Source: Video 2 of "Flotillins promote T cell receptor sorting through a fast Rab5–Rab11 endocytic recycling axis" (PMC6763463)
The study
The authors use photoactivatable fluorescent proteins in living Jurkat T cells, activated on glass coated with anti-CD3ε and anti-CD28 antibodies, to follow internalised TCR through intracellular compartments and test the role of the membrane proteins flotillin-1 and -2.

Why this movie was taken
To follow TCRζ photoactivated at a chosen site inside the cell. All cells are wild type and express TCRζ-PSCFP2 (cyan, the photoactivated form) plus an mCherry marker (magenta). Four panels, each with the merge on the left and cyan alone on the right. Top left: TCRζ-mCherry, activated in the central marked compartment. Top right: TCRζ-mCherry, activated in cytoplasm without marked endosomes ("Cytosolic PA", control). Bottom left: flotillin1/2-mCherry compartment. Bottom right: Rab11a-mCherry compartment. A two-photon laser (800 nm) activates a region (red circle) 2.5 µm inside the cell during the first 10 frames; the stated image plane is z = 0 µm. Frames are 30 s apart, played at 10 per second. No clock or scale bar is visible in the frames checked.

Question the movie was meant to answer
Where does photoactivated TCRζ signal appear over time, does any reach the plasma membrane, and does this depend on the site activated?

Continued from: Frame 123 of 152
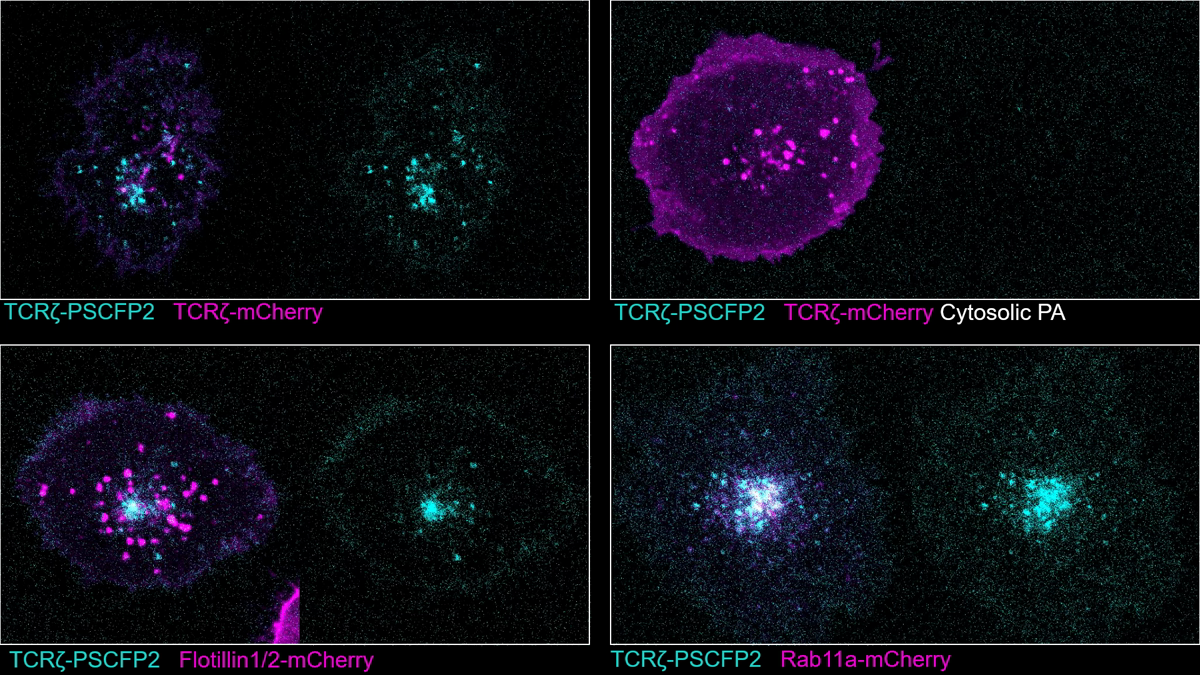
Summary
Jurkat T cells keep internalised TCRζ in endosomes and appear to return some of it to the plasma membrane within 20 min. Each image is held for three frames, so the movie contains 41 time points, ending at frame 123. Activation fills the first 5 min (to about frame 30), when TCRζ-PSCFP2 forms central stores with scattered carriers in all three compartment-targeted cells. The brightest stores stop gaining once activation ends. Carriers then shift, line up and disperse, probably along microtubules. A faint surface-like pool, first hinted at during activation, keeps rising. It outlines the endosome-targeted cell by about 7 min (frame 44) and most of the flotillin cell by about 10 min (frame 62), closing into a full ring there by 13–16 min (frames 80–98). The Rab11a cell keeps the brightest core, overlapping Rab11a, while its haze first fades outward and is nearly even to the cell edge by about 16 min (frame 98). The stores behave differently. The endosome-targeted core loses about 40% of its signal by 20 min while the cell's total falls less than 20%, so bleaching alone is unlikely to explain it. The flotillin core brightens more than twofold as it compacts near the cell centre, and the Rab11a core changes little. Large flotillin vesicles gather around the TCRζ core and partly retreat, carrying little photoactivated receptor. Control vesicles also move, but gain no TCRζ-PSCFP2.

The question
The movie answers this partly. Photoactivated TCRζ appears first in central endosomes and nearby carriers (frames 5–29, during activation), and later as a surface-like pool. Delivery to the plasma membrane is best supported in the flotillin cell, whose outline is brighter than the membrane inside it and matches surface flotillin around the edge (frames 62–123). It is likely in the endosome-targeted cell (frames 44–123). In the Rab11a cell it becomes likely only late (frames 98–123), when the haze no longer fades outward, although no distinct rim forms. No fusion event is seen. In earlier work, most internalised TCRζ stayed in endosomes for at least 450 s (PMC5913236), so slow and partial return fits. The site matters: cytosolic activation gives no spreading signal (frames 1–123). That control argues against stray activation and marker bleed-through, but with no labelled receptor it cannot compare routes. One cell per condition, all wild type, cannot rank the compartments or show that flotillins are required.

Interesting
1. Vesicles brightest in mCherry often carry little TCRζ-PSCFP2. In the endosome-targeted cell roughly a quarter to a half of them carry clear signal; large flotillin vesicles carry little more than their surroundings. They may be lysosomes, where mCherry fluorescence is known to persist (PMC3931630), or separate receptor pools. The partial separation is clear; its cause is not. Test with LysoTracker or LAMP1, and with an untagged flotillin stained by antibody.

2. The flotillin cell's TCRζ core compacts and brightens after activation ends, while large flotillin vesicles draw in around it, crowd it (frame 105) and retreat (frame 114). This could be microtubule traffic converging on the centrosome, a deep store descending into the imaged plane, or brief cargo exchange. I am confident of the movement and unsure of any exchange. Test with a centrosome marker, nocodazole or dynein inhibition, and fast volumetric imaging.

3. The endosome-targeted cell's footprint shrinks by about a third and becomes lobed, gradually from about 6 min, and the flotillin cell retracts by about a quarter, while the control stays round and nearly full size. This may be late synapse contraction, phototoxicity or variation between cells. The control was also given a laser target, which argues weakly against laser damage alone; confidence is low with one cell each. Test with an actin reporter in many cells, comparing laser-exposed and unexposed ones, and check whether receptor delivery changes with spreading.

